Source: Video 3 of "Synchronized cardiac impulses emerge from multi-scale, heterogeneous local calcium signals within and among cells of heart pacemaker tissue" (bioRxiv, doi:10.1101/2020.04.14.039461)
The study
The authors dissect the intact sinoatrial node, the heart's pacemaker, from mice, pin it flat with the endocardial side up in a chamber at about 36 °C, and film calcium with a fast camera on an upright fluorescence microscope. They look at local calcium releases inside cells and at whole-cell calcium transients triggered by action potentials. Tissue motion was blocked with cytochalasin B in some preparations, or corrected afterwards; which applies here is not stated.

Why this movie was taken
Most recordings used the dye Fluo-4, which can load any cell. Here the node is from a genetically modified mouse (pCAGGS-GCaMP8) in which the calcium sensor is driven by the HCN4 promoter, so the signal should come from HCN4-positive cells. One greyscale panel shows the central node; brighter means more calcium. No clock, scale bar or labels are seen in the two frames checked. The paper gives 500-700 frames per second for its imaging generally, but no frame interval, magnification or playback speed for this movie.

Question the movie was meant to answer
What do calcium signals look like, in space and time, in HCN4-positive cells of the central node?

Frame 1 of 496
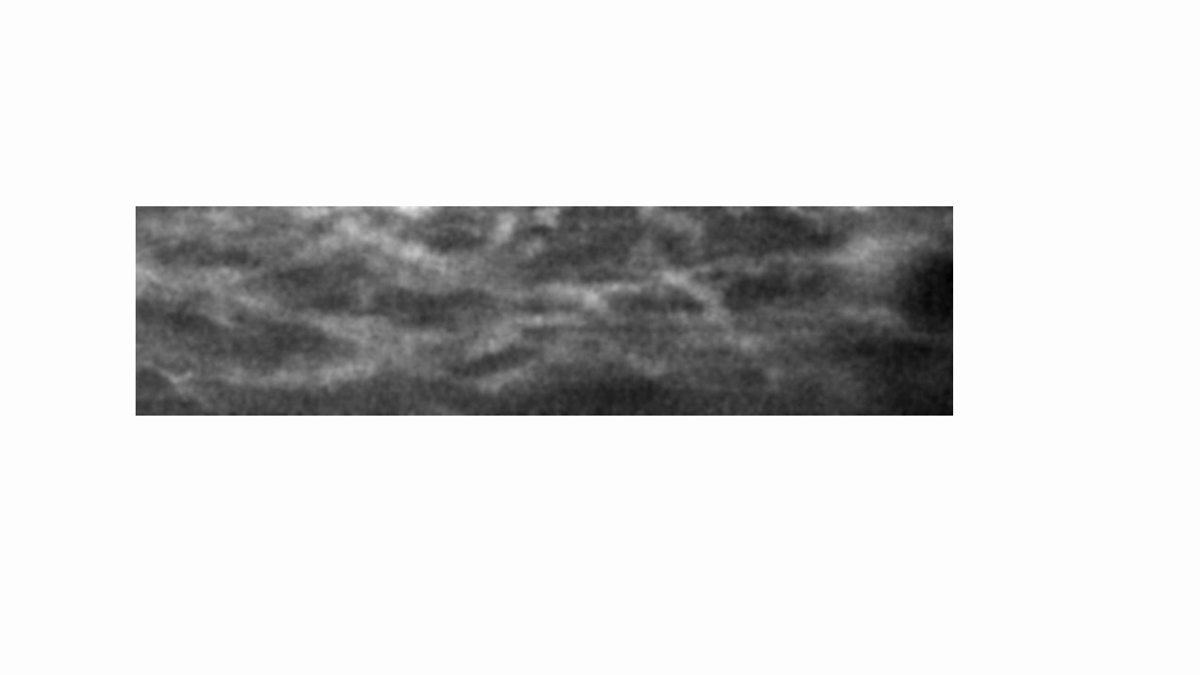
Pacemaker cells of the mouse sinoatrial node set the heartbeat by depolarising on their own between beats. In these cells, HCN4 channels carry inward current after each action potential, while ryanodine receptors release small puffs of calcium from the sarcoplasmic reticulum; the sodium-calcium exchanger turns that calcium into further depolarisation. At threshold, L-type calcium channels open, and the entering calcium triggers release throughout the cell, the calcium transient, before SERCA and the exchanger clear it. Gap junctions couple neighbours, so the node must produce one rhythm from many cells. Because GCaMP8 is driven here by the HCN4 promoter, the movie asks whether HCN4-positive cells fire together and alike, or differ in timing, size and local release.

The labelled cells form a mesh of slender, branching and crossing strands, mostly running along one axis, with weakly fluorescent gaps that probably hold unlabelled cells, connective tissue or cells out of focus. Their fluorescence is modest and graded, with no cell flaring far above its neighbours, which would fit the interval between beats. One frame cannot establish that, since brightness also reflects sensor amount and overlapping cells; later frames must show which strands change.

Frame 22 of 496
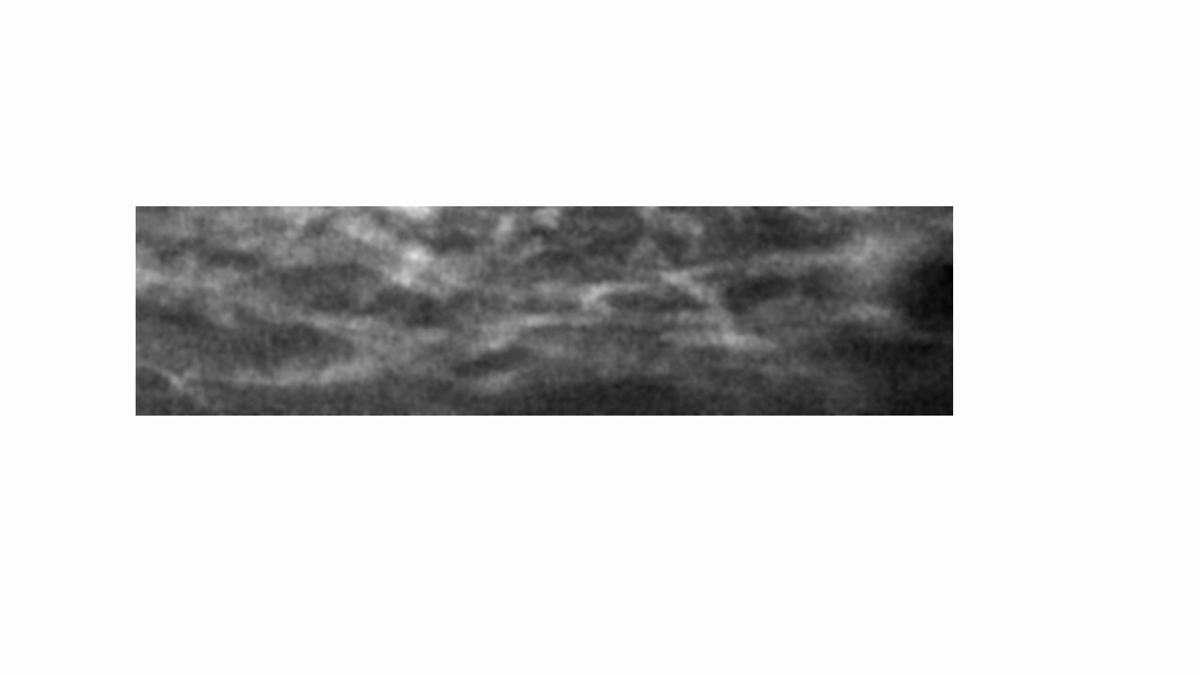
The HCN4-positive cells are still between whole-cell transients, or at least not firing as a group, but calcium is rising locally in a few of them. One obliquely running strand develops a bright patch, and a dimmer band parallel to it, just beneath, brightens with it; the signal in the band runs down along it over about 17 frames, and both are now the clearest change in the mesh. The lower end of a separate branching strand brightens by about a third and then stays raised. A third strand, stepped and leading toward the branching cell, brightens at its step early on and is already fading.

Slow, confined rises fit ryanodine receptors releasing calcium from the sarcoplasmic reticulum, and the moving signal in the band suggests sites recruiting each other. If so, the exchanger would be turning that calcium into inward current. A weak transient in a single cell could look similar at this resolution. The sites are far apart and peak at different moments, so they more likely act independently than as one spreading wave. This supports the earlier reading of a quiet interval, though not a silent one.

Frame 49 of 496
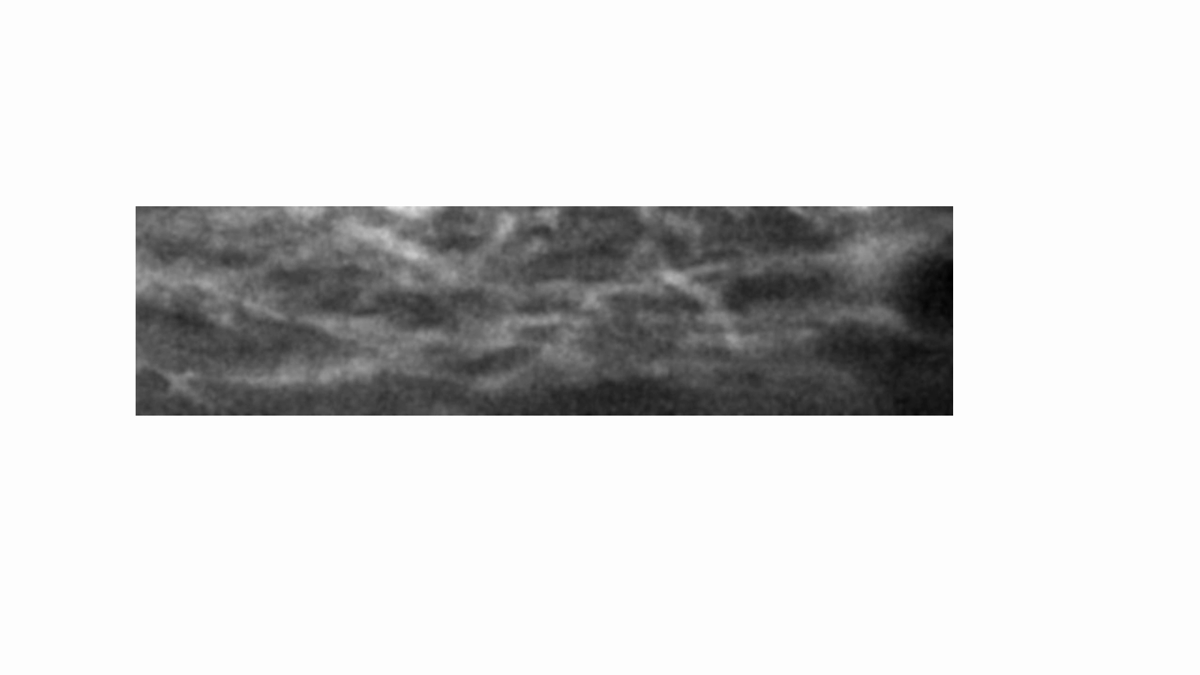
Calcium release in the obliquely running cell has passed its peak and is being cleared where it began, while the same cell brightens further along. Its compact patch fades over the first half of the interval. The signal then becomes an elongated streak reaching toward the strand's upper end, strongest shortly before now and slightly weaker since. That order fits a short calcium wave, with released calcium opening neighbouring ryanodine receptors as SERCA and the exchanger empty the first site. Separate releases, or two overlapping cells, could look the same.

The lower end of the branching strand also dims, while its upper crossing stays bright. A faint, diffuse patch appears among the strands between these two cells, probably a release in another cell, perhaps slightly out of focus.

The mesh still shows no shared transient. The first patch's decline without recruiting its neighbours strengthens the case for local release, though a weak single-cell transient remains possible.

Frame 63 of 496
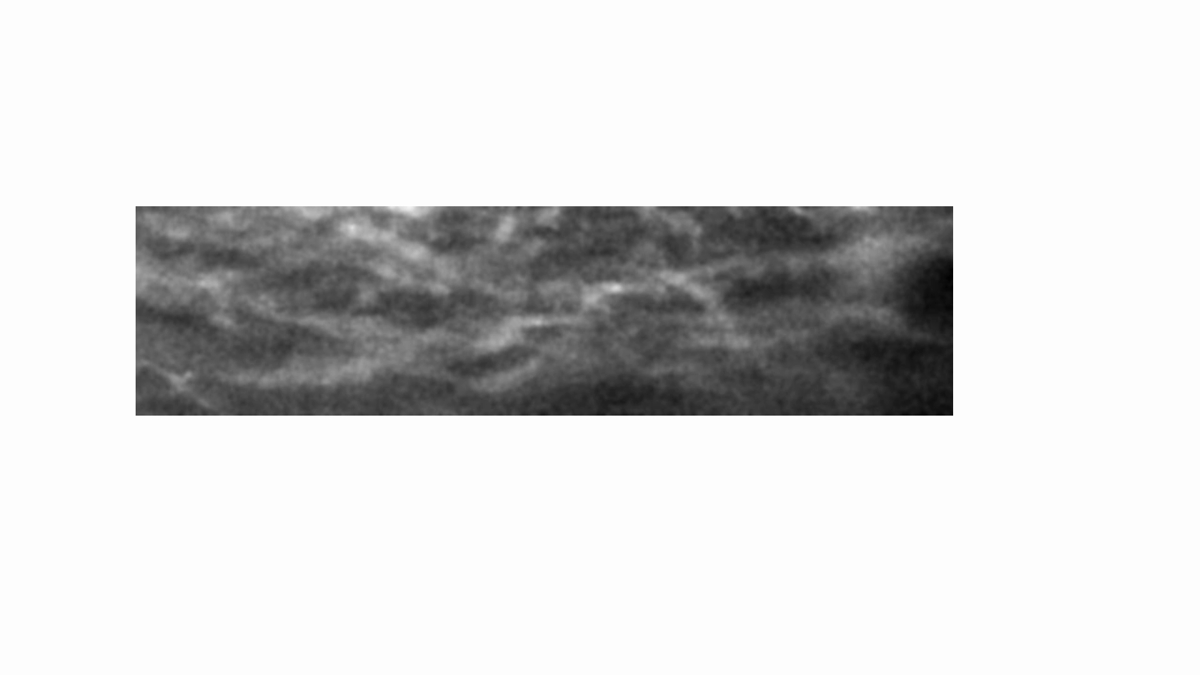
Calcium release has moved to other HCN4-positive cells, while the sites active earlier recover. Along the stepped strand beside the crossing of the branching cell, a segment brightens over the first half of the interval. It then develops a compact, intense spot that persists and lengthens along the strand. A second segment, lower along the same line, rises over roughly the same period. Ryanodine receptors at separate sites probably open and recruit nearby ones. The two segments may belong to one cell or to two coupled cells, and no clear front travels between them, so a wave is not established. Slight motion or refocusing could sharpen these thin strands, but is less likely to explain such a confined, lasting spot.

In the oblique cell, the streak weakens overall, consistent with calcium removal, although a small spot near its upper end is brighter now. The diffuse patch between the strands also fades. Activity therefore alternates among sites, still without a transient shared across the mesh.

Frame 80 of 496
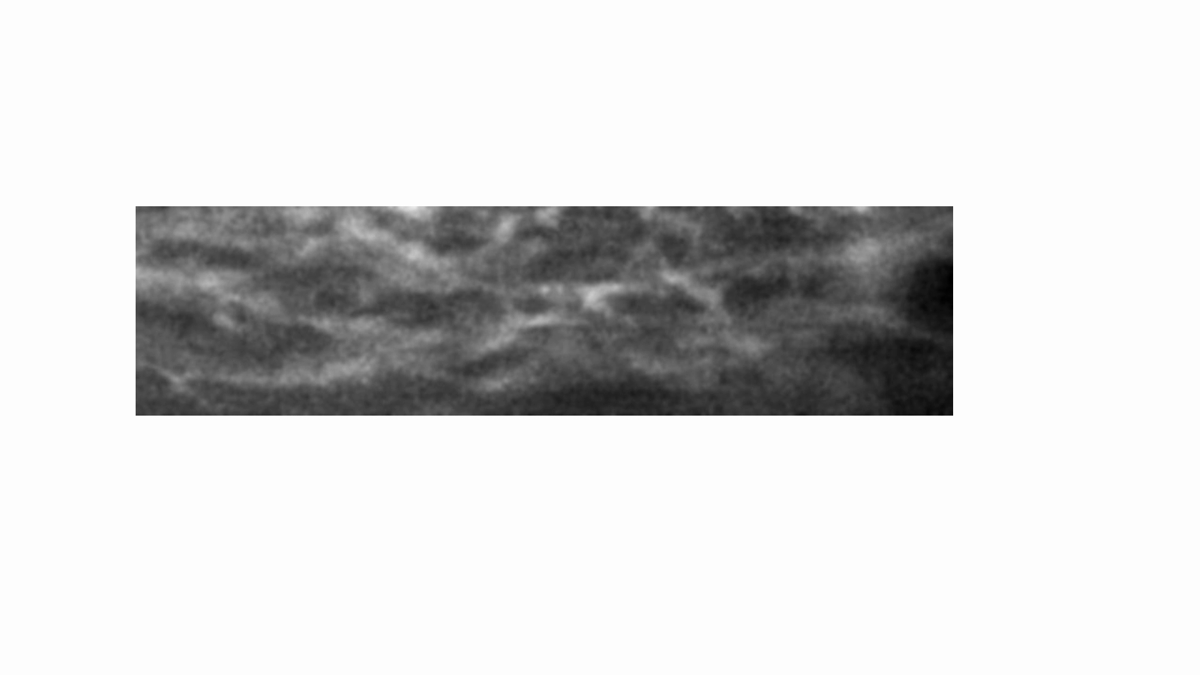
Calcium release continues in the stepped strand, but the active site moves within it. The compact spot stays intense through most of the interval, then its far end, toward the branching cell's crossing, weakens. The signal becomes strongest at the near end, where a short fork appears, and small faint spots emerge beyond it, farther from the crossing. The shift is steady along the strand rather than a jump between two spots, so a short wave is now more plausible here: ryanodine receptors recruit neighbours while SERCA and the exchanger clear the first site. Separate releases in overlapping cells could still give the same pattern.

The lower segment keeps its thin upper part but loses signal lower down, probably as calcium is removed. In the branching cell the crossing hardly changes, while the lower arm and tip fall to their dimmest level so far. A strand on the far side of the oblique cell, away from the branching cell, brightens over the same frames. Still, no transient sweeps the mesh: HCN4-positive neighbours remain out of step, with one cell recovering while another releases.

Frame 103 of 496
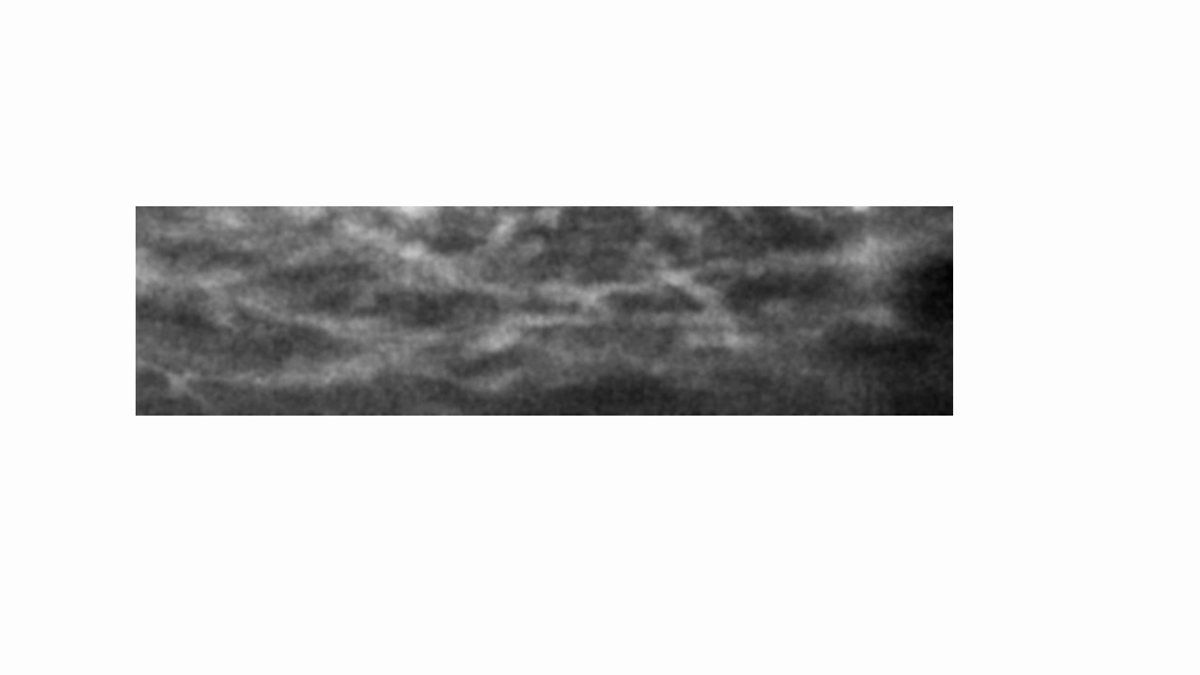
Calcium release runs on through the stepped strand as a short wave while it builds at the lower end of the branching cell. The segment that fired first is now dim; the fork at the step peaks early in the interval, and the signal then passes onto the thin arm beyond it, farther from the crossing, which is brightest about eight frames after the step and fades by now. Segment, step and far arm therefore peak in turn over roughly 25 to 30 frames, as expected if ryanodine receptors recruit their neighbours along a strand. This could be one cell or two coupled cells.

The branching cell's lower end recovers from its low point. A short segment beside the tip appears as a separate spot and joins it into a band, strongest shortly before now. Separate sites joining this way fit local recruitment, although the band could belong to an overlapping cell. This end also brightened early in the movie, so the same region seems to release repeatedly, probably after its store refills and its receptors recover.

The lower segment's far end brightens again late, and faint strands below the step also rise and fall. HCN4-positive cells still show no shared transient.

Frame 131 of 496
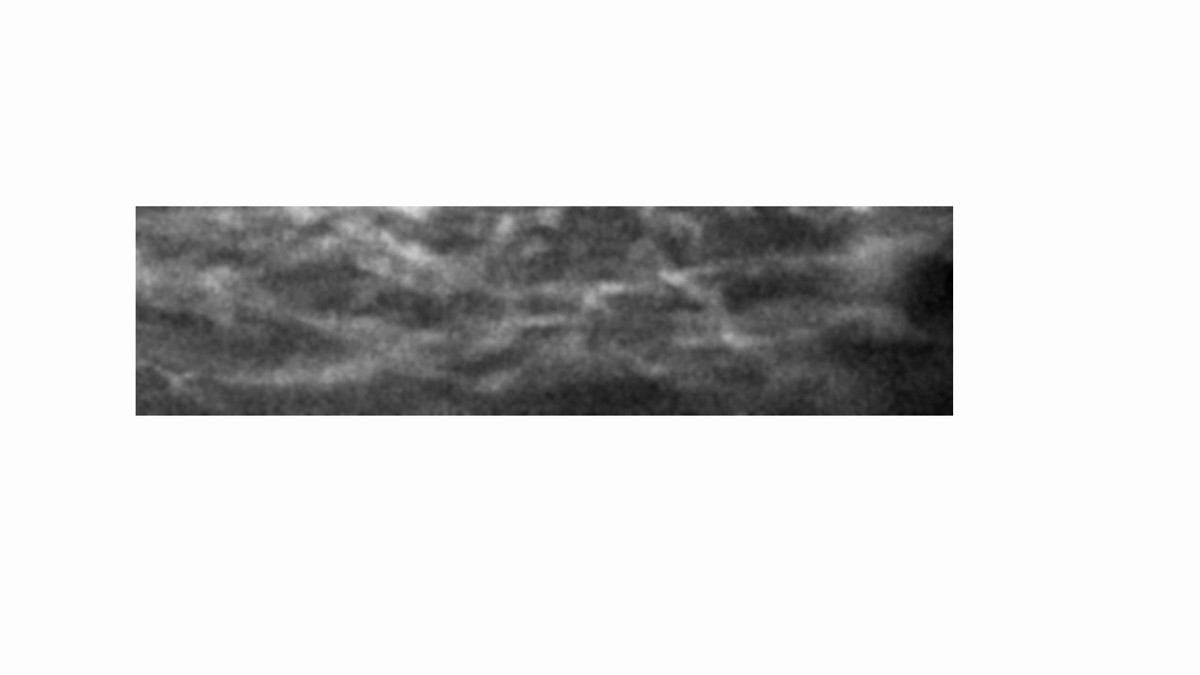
Calcium release moves into the branching cell's arm, then returns to the stepped strand at sites that had released and recovered. The lower arm of the branching cell brightens by about a sixth in the first half of the interval, so that it briefly looks continuous down to the tip, and then dims. The band beside the tip breaks up over the same period, and a compact spot reappears at the tip only by now, some 20 frames after the arm's peak. That delay could be slow recruitment of ryanodine receptors along the cell or a separate release.

In the stepped strand, the segment between the step and the crossing is weak at first, then gains a compact bright spot past mid-interval. Its receptors have probably recovered and its store refilled enough to release again. No front clearly travels in from the crossing, so local reactivation fits better than spread from the neighbour.

The lower segment loses its broad lower end, consistent with calcium removal, and the oblique cell brightens again late, after dimming. Reactivation in several HCN4-positive cells, still without a shared transient, suggests recurring local release, although weak single-cell transients remain possible.

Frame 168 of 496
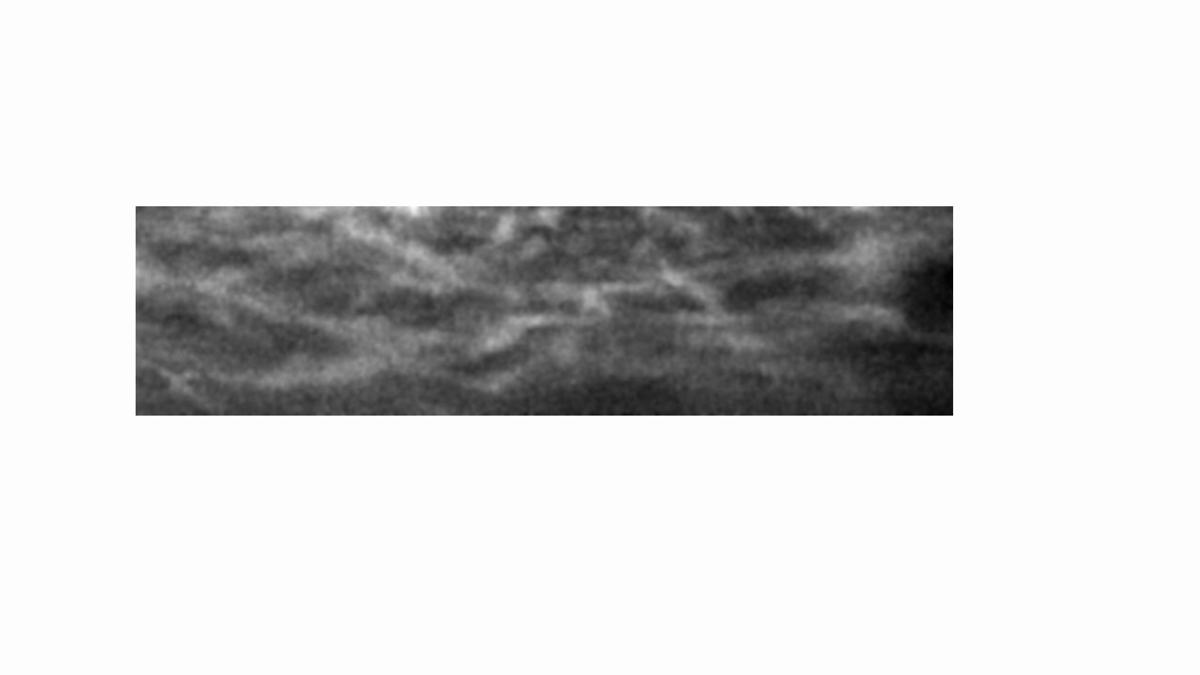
Calcium release passes through several HCN4-positive cells in turn, as earlier sites recover. The oblique cell forms a compact bright spot early, and the band beneath it lights up at the same time; both then spread and fade. The branching cell's lower end brightens briefly as a band, then declines.

In the stepped strand, the spot nearest the crossing weakens before the step becomes intense past mid-interval. The arm beyond the step and the lower segment then brighten, peaking a few frames later and only beginning to fade now. This order away from the crossing has been seen before, which supports a wave carried by ryanodine receptor recruitment, either within one cell or between coupled cells. Delayed independent releases remain possible. A thin strand between the step and the branching cell's arm carries a similar moving signal, here toward the branching cell.

Each site so far releases again after roughly 50 to 70 frames, but the sites do not share a phase. Weak, staggered whole-cell transients therefore remain an alternative. Without a known frame interval, this recurrence cannot be matched to the heartbeat.

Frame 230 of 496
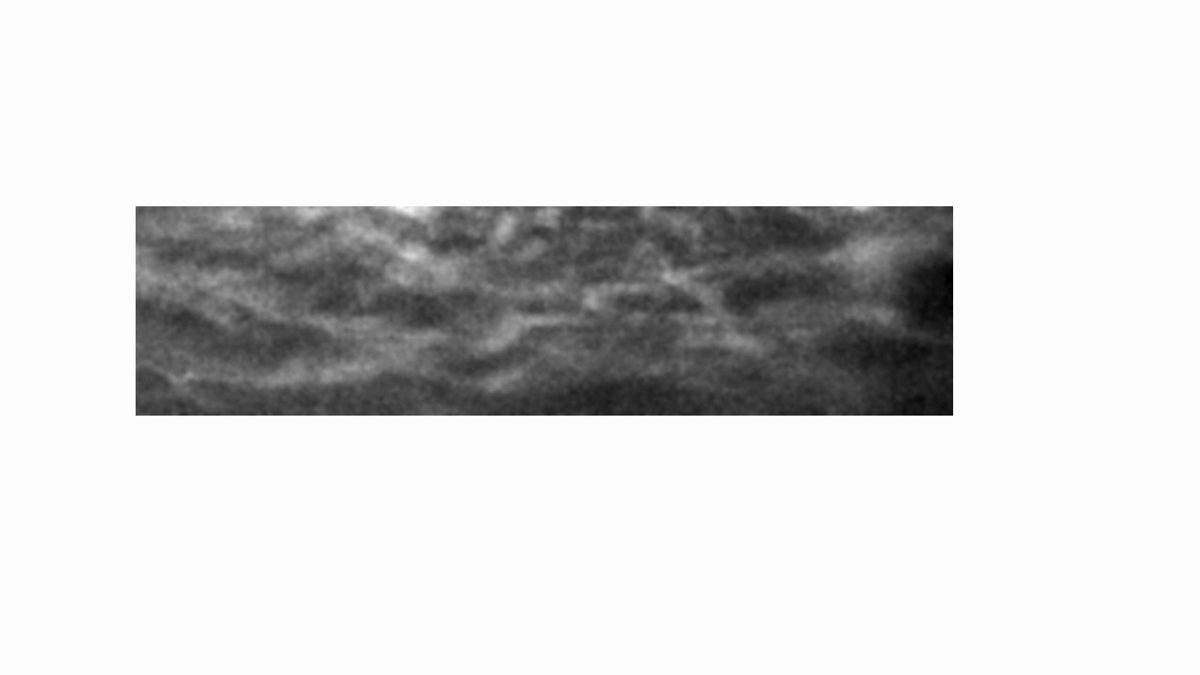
The HCN4-positive cells go through another round of calcium release, and the strongest rise comes from a normally dim cell beneath the stepped strand. It brightens first near the lower segment and then along its length, by almost half within about ten frames, and clears just as quickly, a brief and steep release that again fits recruitment of ryanodine receptors along one cell.

Just before this, the stepped strand's segment beside the crossing brightens strongly, and the signal then moves to the step and onto the arm beyond it within about 16 frames, a clear short wave away from the crossing. The segment has now flared three times about 60 frames apart, so this site is locally rhythmic; either store refilling or a weak, staggered whole-cell transient could set that pace.

In the branching cell, arm and lower end brighten modestly together early on, and the lower end rises again later. In the oblique cell, a spot gives way to a streak with a signal moving down the band beneath it.

A thin strand above the step becomes about a quarter brighter from the start of the interval and does not return. That is unlike the brief releases and may be a lasting rise in calcium or a strand coming into focus. No transient is shared across the mesh.

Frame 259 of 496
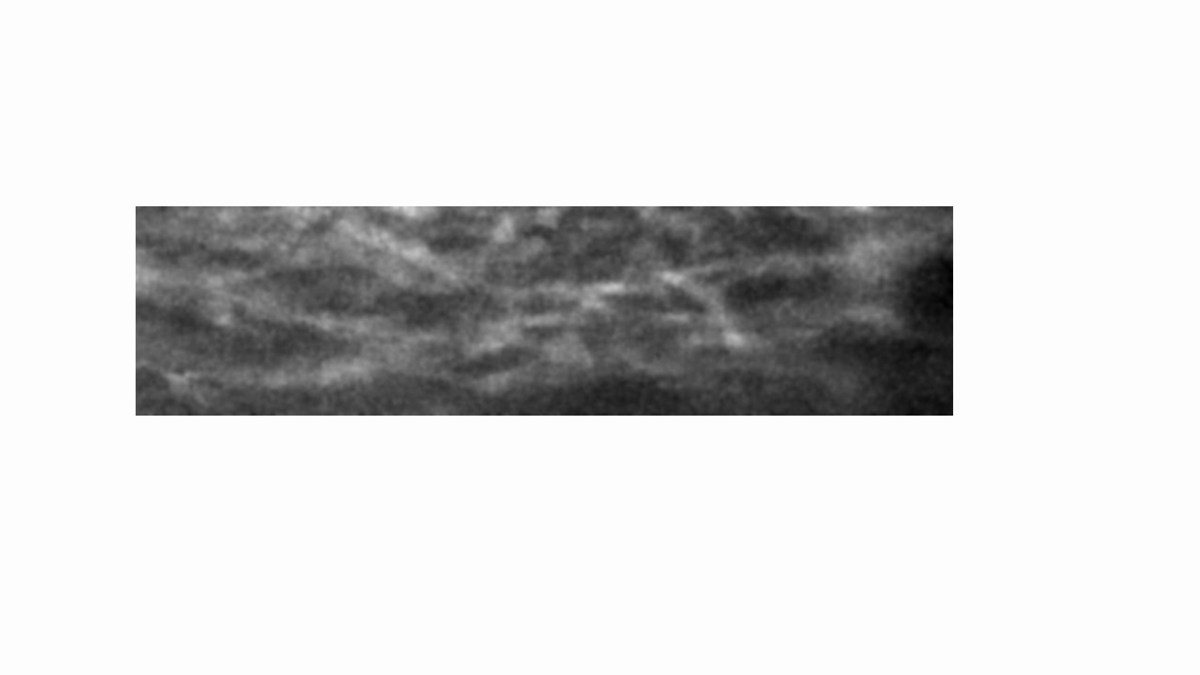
The HCN4-positive cells enter another round of calcium release, again staggered. In the branching cell, the lower arm strengthens first, then the signal runs down it over about ten frames, and a compact spot at the tip is brightest now. That continuous shift supports spread by ryanodine receptors recruiting their neighbours. A short, thin strand lying between this arm and the step also brightens, by about a third, and is near its maximum now.

The stepped strand flares a fourth time. This time the step and the arm beyond it brighten before the segment leading toward the crossing, opposite to the earlier order, so no fixed direction of travel can be claimed. The strand's outline changes from a compact block to a fork to a thin line because different arms light up in turn; the neighbouring strands stay where they were, so tissue motion is an unlikely cause.

In the band beneath the oblique cell a signal rises and passes, and the strand above it returns to a streak as calcium spreads or is removed. A diffuse patch rises beside the lower segment, probably in another cell. Still no transient is shared across the mesh.

